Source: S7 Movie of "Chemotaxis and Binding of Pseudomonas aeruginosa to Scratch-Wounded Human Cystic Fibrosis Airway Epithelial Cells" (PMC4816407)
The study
The authors grow human cystic fibrosis airway epithelial cells (CFBE41o- line) as confluent layers on coverglasses, add the bacterium Pseudomonas aeruginosa, scratch the layer with a needle in the field of view, and film bacteria and cells by confocal microscopy. They vary the bacterial strain, the epithelial cells and the bathing solution.

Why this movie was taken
It is the alkaline half of a pH comparison; its partner was filmed at pH 6. The cells are bathed in HEPES-buffered Ringer at pH 8 with PAO1 bacteria expressing GFP (about 2 per cell). The cells are loaded with BCECF, a green dye used here only to make them visible, so cells and bacteria both appear in this single greyscale panel. The caption mentions no dead-cell dye for this movie. The layer is wounded after about 3 min. The methods give a 20x objective focused about 2–5 µm above the layer and one image every 20 s; no clock or scale bar is visible in the frames supplied.

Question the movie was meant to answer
At pH 8, how are the bacteria distributed and how do they move before and after the cell layer is scratched?

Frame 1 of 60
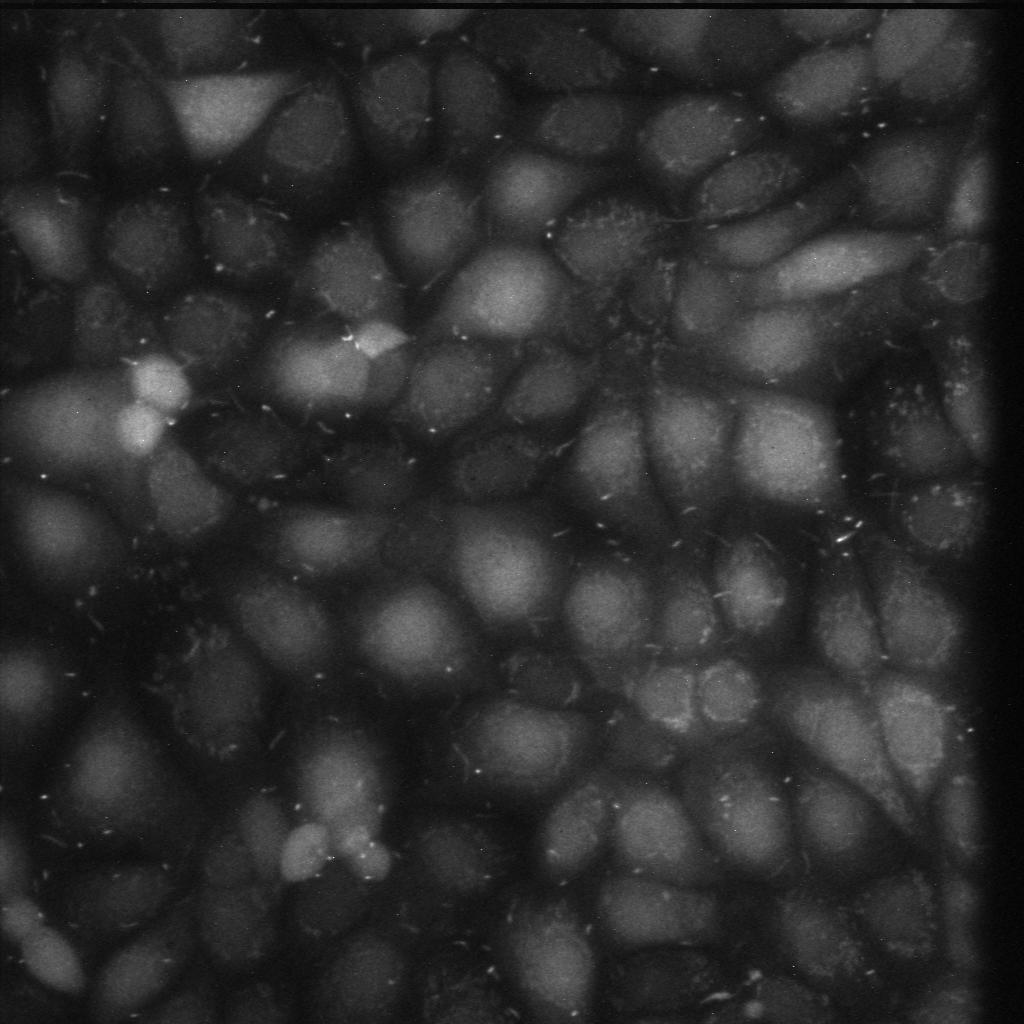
An intact sheet of CFBE41o- airway cells shares its alkaline bath with a sparse, dispersed population of *P. aeruginosa*. The epithelial cells abut one another with no wound gap, and most retain BCECF, which esterases trap in the cytosol, so their membranes are largely intact. Their uneven brightness probably reflects dye loading and cell thickness and can't be read as pH here. A few small, bright, rounded cells sit on or between their neighbours, perhaps loosely attached or being shed.

The GFP-expressing bacteria appear as dots and short, sometimes curved streaks over cells and borders. PAO1 swims with a single polar flagellum and biases its runs and reversals by chemotaxis, so the streaks may be cells moving during the scan, though one frame cannot separate swimming from attachment. Small groups lie near a junction between cells and beside some rounded cells, but no large cluster has formed, despite about two bacteria per cell having been added; many may be outside the focal plane.

An intact epithelium normally keeps its cytosolic contents and basolateral surfaces away from bacteria. The scratch will break cells open and expose both, testing whether PAO1 at pH 8 still swims toward, and collects on, damaged cells.

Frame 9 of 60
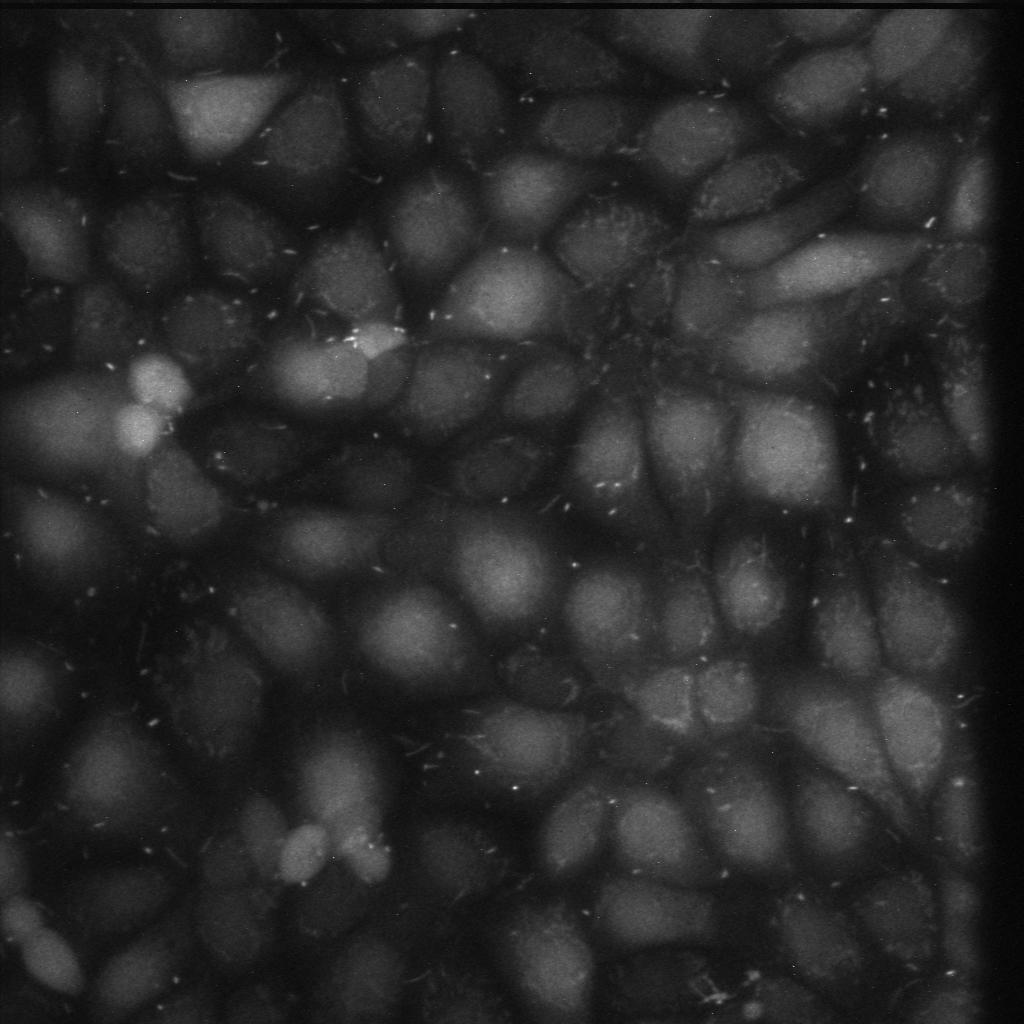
Before the scratch, PAO1 remains motile at pH 8 and explores the whole epithelial surface without settling on it. Over about 160 s, most bacterial dots and streaks appear at new sites from one image to the next, and the streaks point in many directions, which fits flagellar swimming better than bulk flow. Twenty seconds is too long to follow individual swimmers or measure their speed.

The loose group near the cell junction persists for several images, then has largely dispersed by now, so it was probably a transient encounter rather than a growing colony. A few bright spots persist beside a small, bright rounded cell, perhaps attached bacteria. Fine speckles that stay fixed within some epithelial cells are more likely dye in organelles than bacteria, so not every dot should be counted as PAO1.

The epithelial cells keep their positions, contacts and BCECF. With no wound yet, this is the baseline: swimming bacteria and no strong, lasting focus of attraction.

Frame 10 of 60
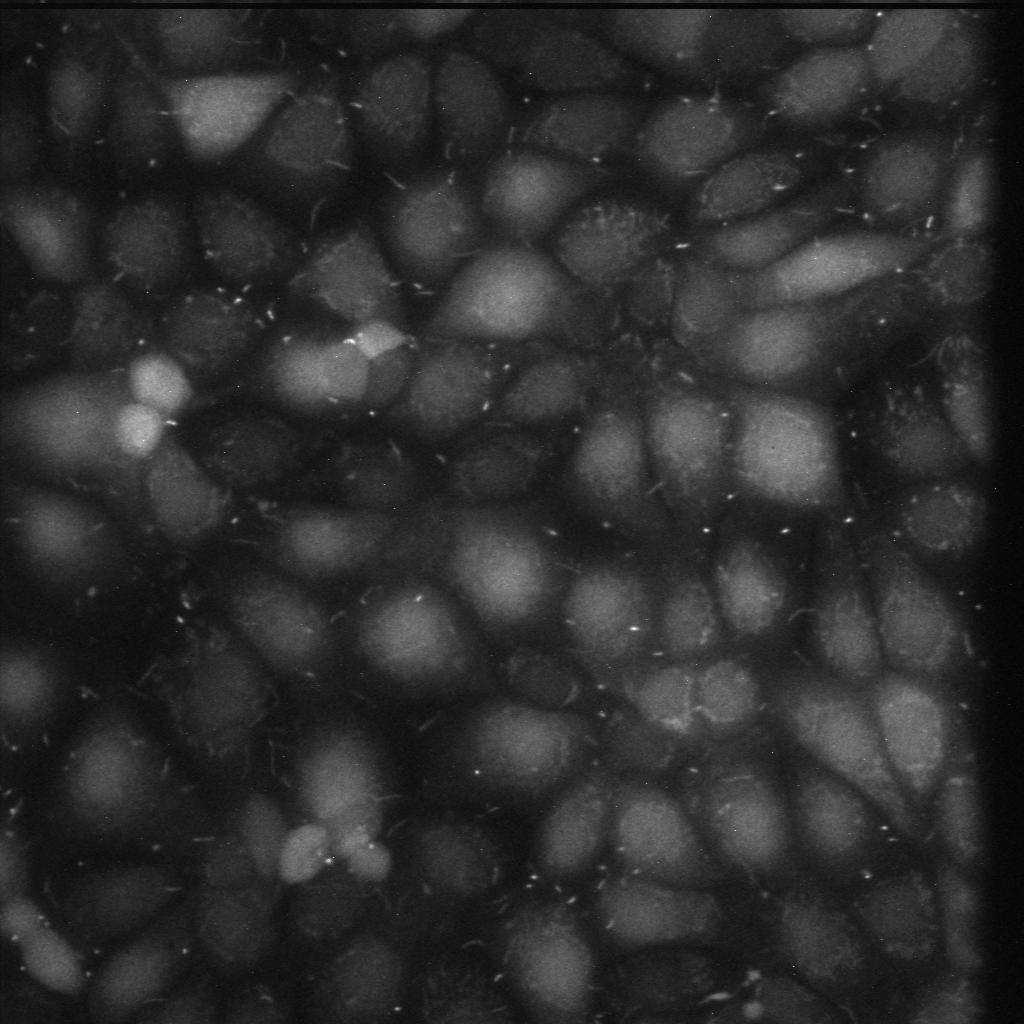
The epithelium is still intact, and at about 180 s, close to the planned time of the scratch, no wound or BCECF loss is visible. Most PAO1 keep swimming. Three bacteria grouped over one epithelial cell in the previous image are gone 20 s later, while new dots and streaks appear over neighbouring cells and borders. This turnover without any net build-up suggests that the intact surface offers no strong, lasting attractant gradient.

A minority look held in place. One bright dot at a cell border and another beside a cell in the lower half of the layer occupy the same spots in both images, so "without settling" in the last note was too absolute. They are probably bacteria attached by a pole, pili or flagellum, though a fixed dye-containing particle would look the same. The bright seam between two touching cells also persists and is more likely epithelial than bacterial.

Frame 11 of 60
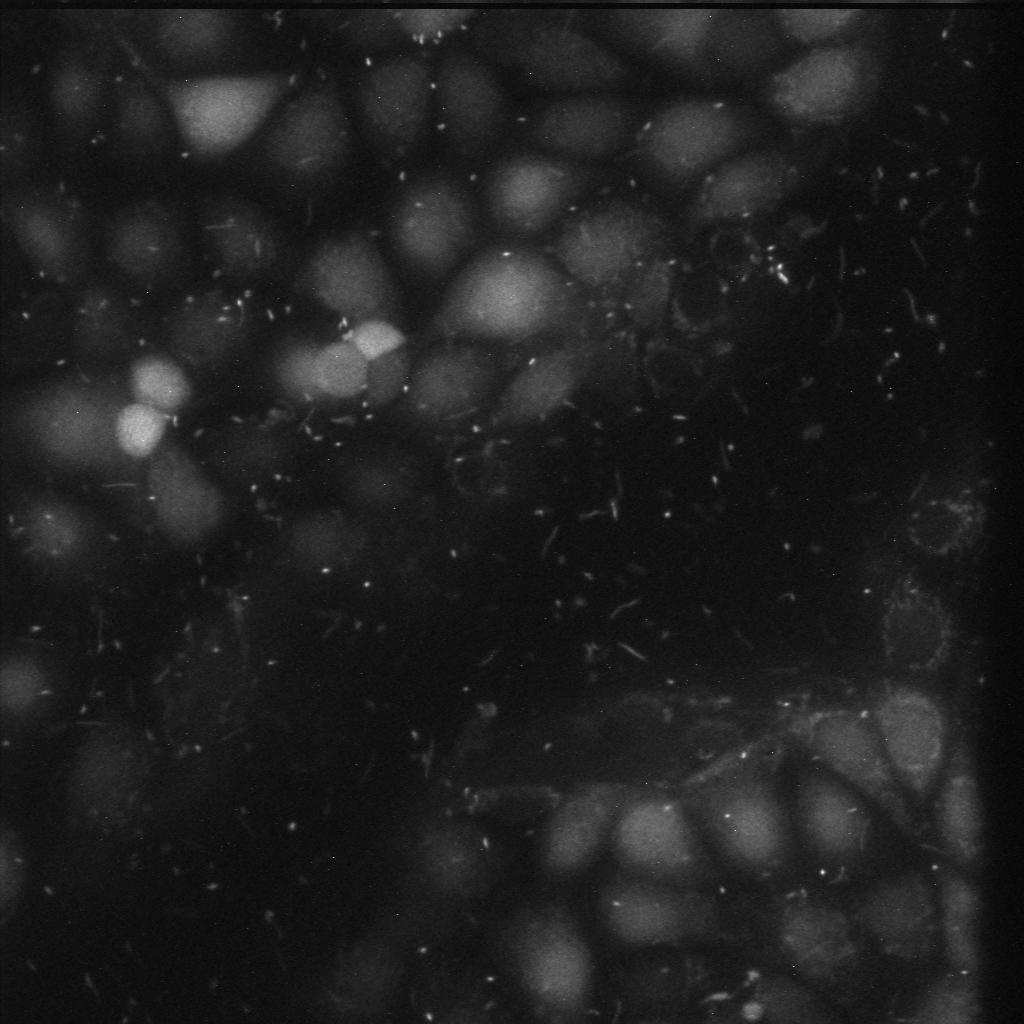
The needle has torn a broad diagonal wound through the epithelium within one 20 s interval, removing or breaking open many cells. Cells along the margins show two fates. Many neighbours keep BCECF and their positions, so their membranes held. Several others stay in place but lose diffuse dye from cytosol and nucleus, leaving faint, speckled rings around dark nuclei. These are probably ruptured cells whose soluble contents escaped while organelles kept some dye, which supports reading the earlier fixed speckles as organelles. Torn sheets and strands, probably cell remnants, line the lower edge.

PAO1 already occupy the opened space, mostly as scattered single cells with streaks in many directions, so they are not yet massed there. A tight new group lies beside dye-depleted cells at the upper margin. It could be early attraction to leaked contents, but the needle's stirring or a chance encounter could also explain it; persistence and growth would favour chemotaxis.

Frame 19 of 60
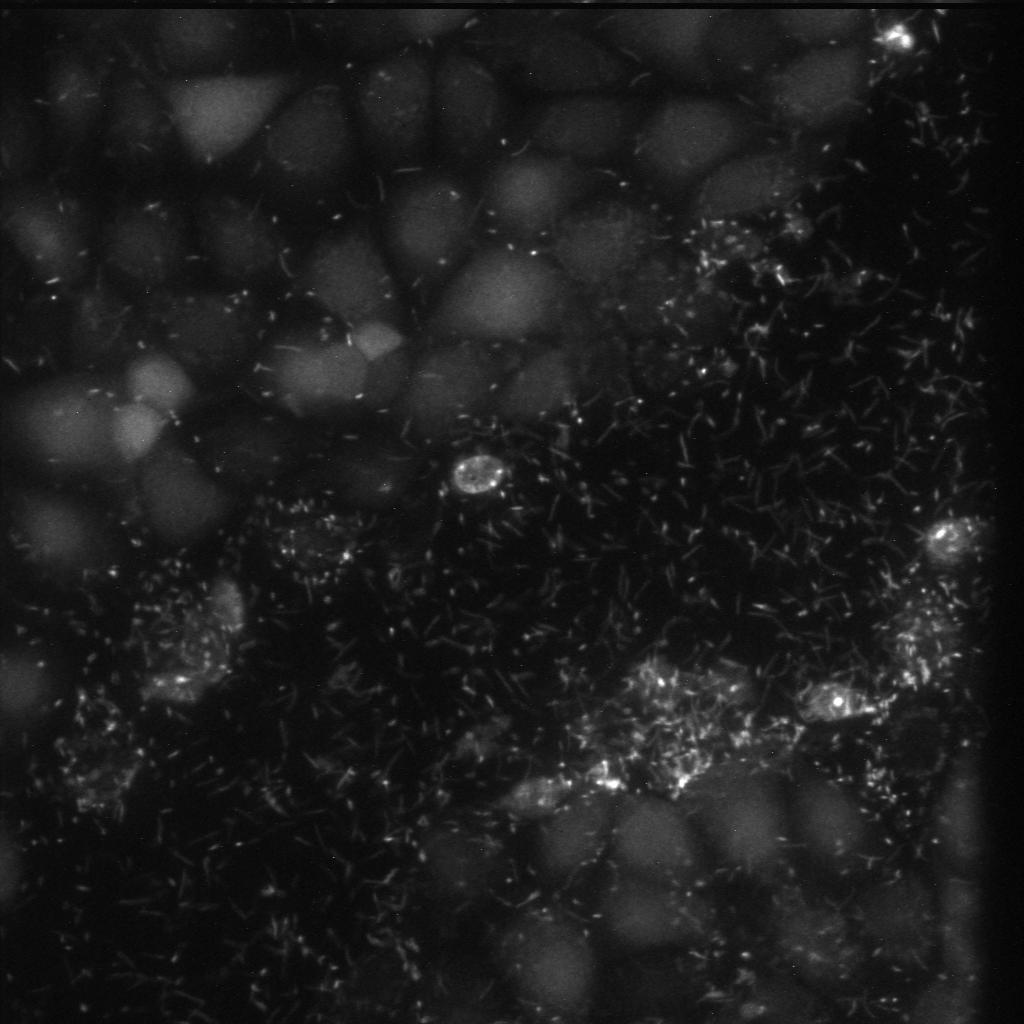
PAO1 at pH 8 responds to the wound within about a minute, swimming in from elsewhere to mass on damaged epithelium. Numbers remain low 20 s after the wound appears, but by 60 s a dense swarm covers the torn remnants along the lower margin and a second one covers ruptured cells farther along the opposite margin. In the open gap, bacterial marks rise from about 30 to 140 in 80 s. Division is far too slow for this, and bacteria over intact cells stay sparse, so chemotaxis toward leaked contents is the likely cause. The early group at the upper margin breaks up within 20–40 s, leaving one fixed bright pair; a new gathering forms later on the ghost cells beside it, so the first group was not the seed of a swarm.

The swarm peaks about 80–120 s after the wound appears, then loosens into clusters on individual damaged cells while swimmers fill the wound, perhaps as the attractant gradient flattens. Several dye-depleted cells already show smooth, compact bodies that brighten steadily from about 40–60 s. Their shape and fixed inner spots suggest nuclei taking up a fluorophore through broken membranes, with bacteria crowded around them.

Not all survivors of the scratch were safe: two BCECF-filled cells at the lower margin lost their dye within 20 s. One remains a nearly bare ghost, so damage alone doesn't guarantee colonisation.

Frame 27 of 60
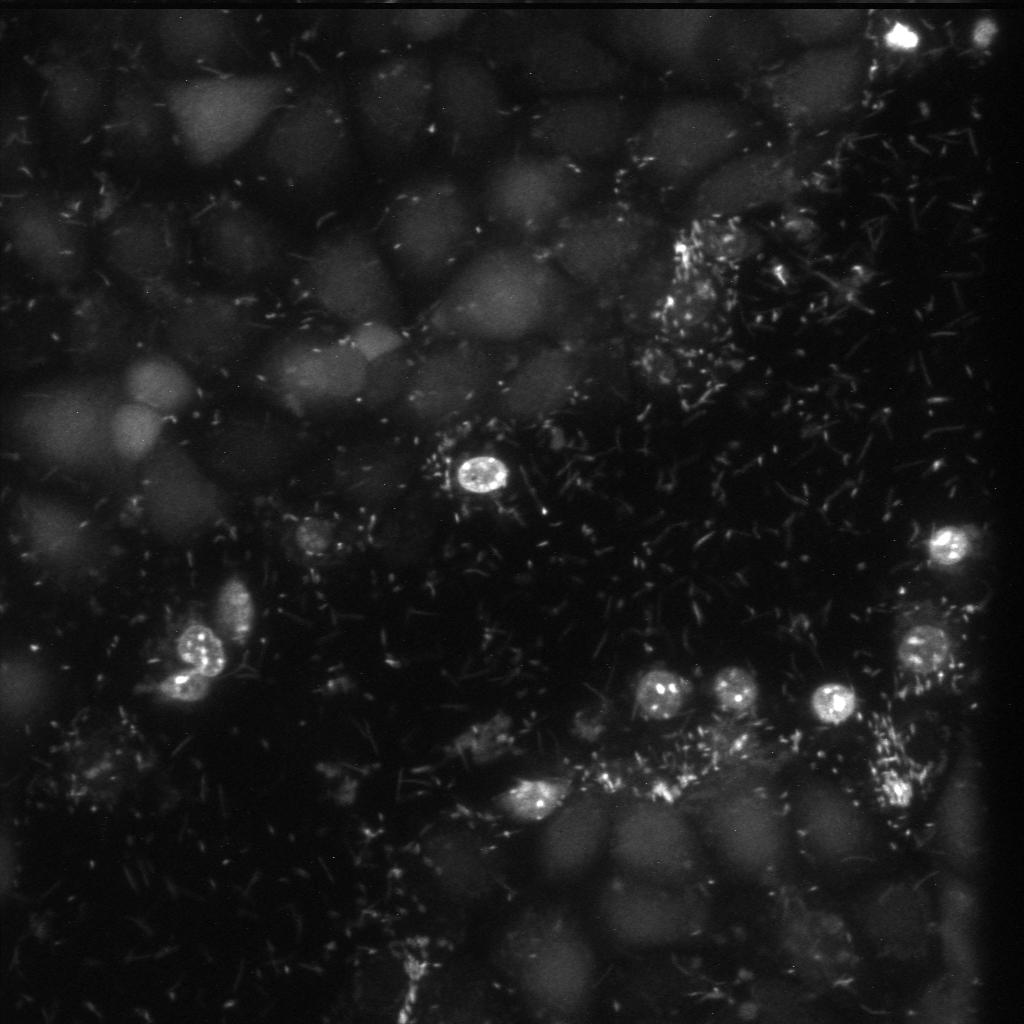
PAO1 are leaving the first damaged cells, and their swarm breaks into smaller, local clusters. Over about 160 s, the mass on the lower remnants thins and swimmers in the open gap fall by about a third, while bacteria build a tight, growing wedge along the side of the formerly bare ghost cell, line the rim of a pale, dye-poor cell farther along the lower margin, and crowd damaged cells at the upper margin. Probably the early leak runs out and its gradient flattens, while cells that are still leaking become the stronger sources.

As bacteria clear, the smooth round or oval bodies stand out and keep brightening, with fixed spots like nucleoli, which strengthens the reading that they are nuclei. A fluorophore probably enters through broken membranes and binds inside them, though its identity is unknown. One further bright body appears fully formed within 20 s at the far end of the upper margin, so it probably drifted or settled there rather than staining in place. Irregular, speckled clumps also stay fixed on the bare floor of the wound; they may be settled cell debris, with or without trapped bacteria, and should not be counted as swimmers.

Most intact neighbours keep BCECF and attract few bacteria. The wound shows no clear closure, as expected for epithelial migration within minutes.

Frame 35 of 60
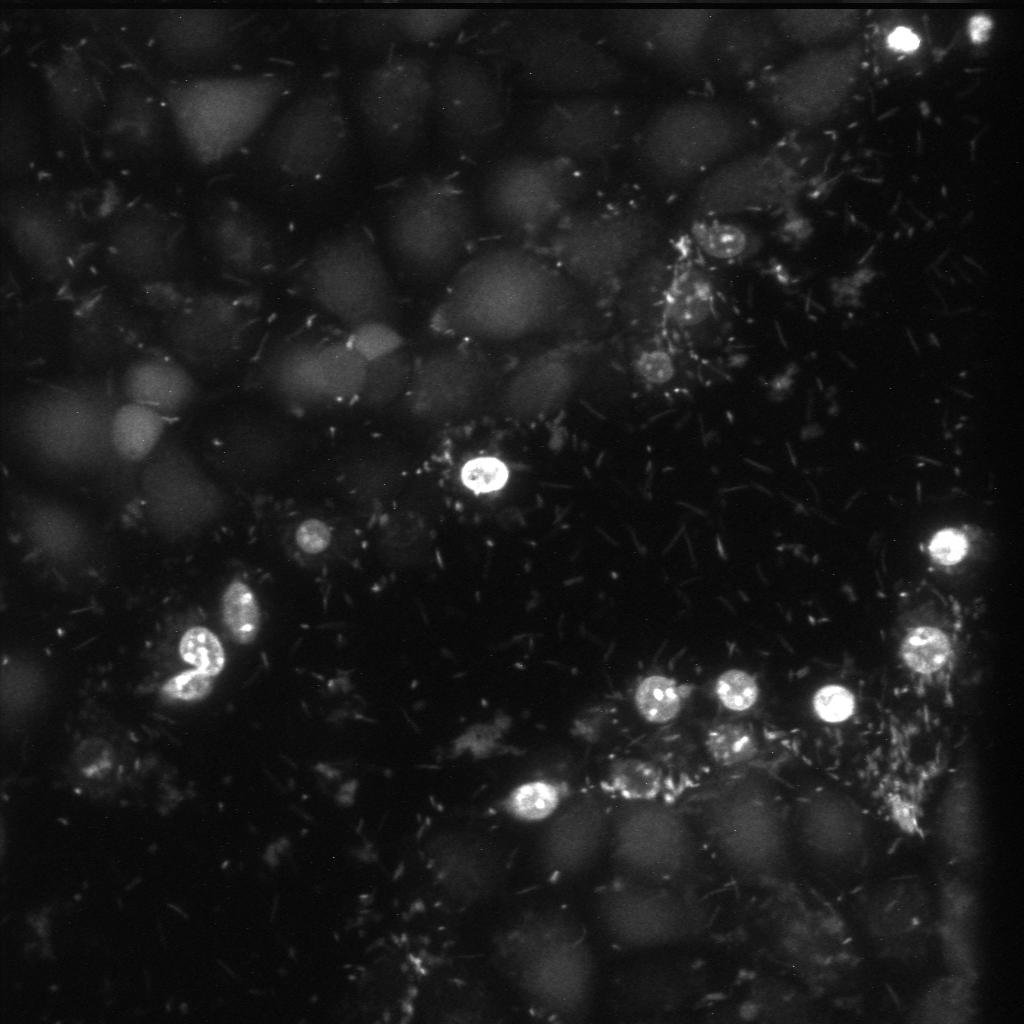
The wound response keeps decaying in most places about eight minutes after the scratch, as damaged cells pass from attracting PAO1 to standing as exposed, stained nuclei. Swimmers in the gap fall by roughly 40% in 160 s, and the clusters at the upper margin and along the pale cell's rim thin out modestly. The exception is the right end of the lower margin: bacteria there first pack into a dense wedge beside the ghost cell, brightest about halfway through this interval, and only then begin to spread while holding their numbers. A cell that ruptured or leaked late would explain a source that outlasts the others, though attachment would also hold bacteria there. Remaining streaks still change position and direction, so the decline isn't a general loss of motility at pH 8; a fading attractant gradient fits better.

Nuclei sharpen gradually in cells that bacteria recently crowded, including several at the upper margin and two at the lower, while earlier ones brighten further. This supports the nuclear reading. Bright spots resembling nucleoli suggest binding to nucleic acid or nuclear protein, but the fluorophore remains unknown. Most intact neighbours keep BCECF and draw no swarm, and the gap stays open.

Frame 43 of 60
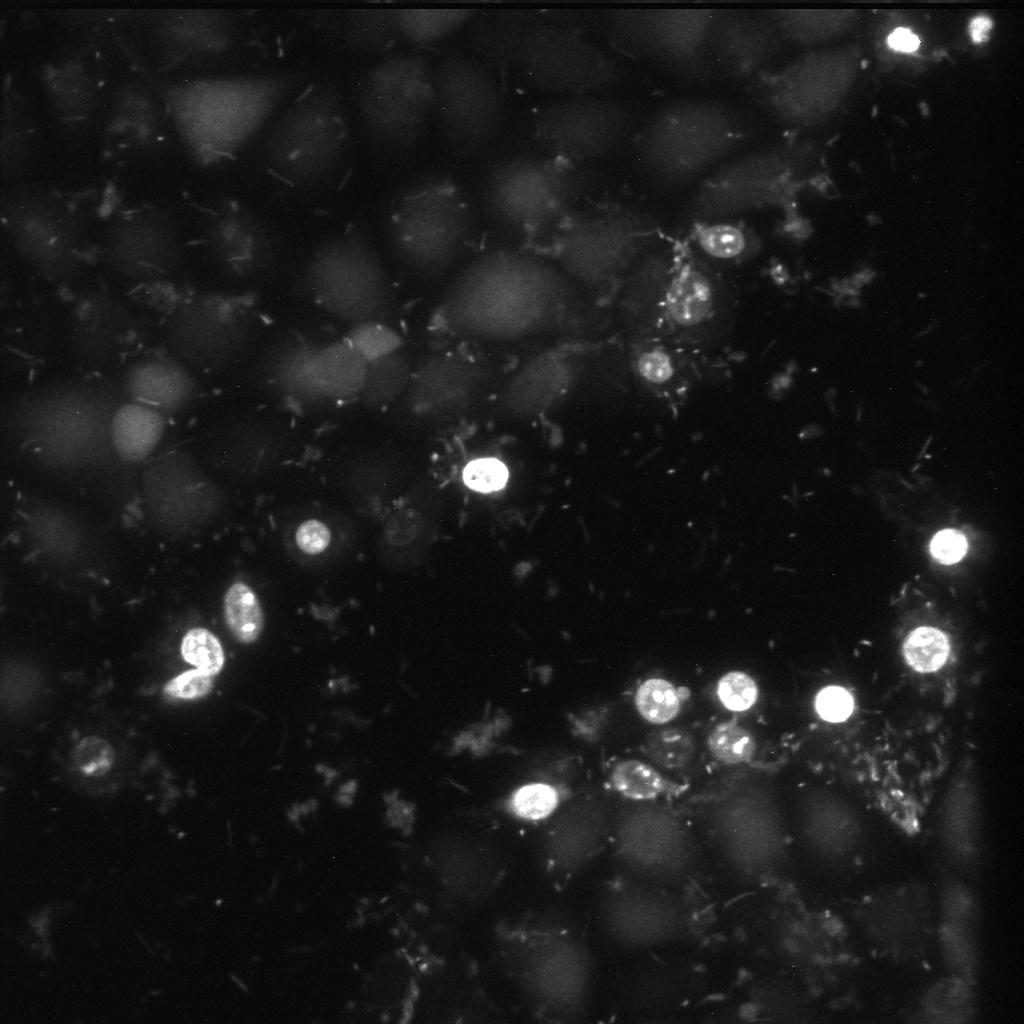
Over the next 160 s, to almost 11 minutes after the scratch, the chemotactic response keeps winding down. Swimmers over the bare area fall by about half, and the cluster beside the upper-margin nuclei shrinks to a few dots and short chains. Bacteria don't build up over intact cells instead, so some probably disperse into the bath above as attractant leakage fades. Rods at the lower right and intact cells also blur and dim slightly, which suggests slow focus drift, so some bacteria may have left the plane rather than the wound. Those that remain still shine and change position, which argues against GFP bleaching or lost motility. The lower-right gathering spreads out but keeps its numbers, probably a mix of attached cells and a weak residual source.

More speckled clumps come to rest on the bare wound floor and then stay fixed, probably cell debris settling out of the bath.

Damaged nuclei keep taking up fluorophore, gradually and at different rates. The brightest nuclei approach saturation, which hides their nucleoli, while an upper-margin nucleus sharpens and faint ones emerge at both margins. Slow entry and binding fits this, and the late nuclei may have become permeable later. Most intact neighbours keep BCECF, and the wound stays open.

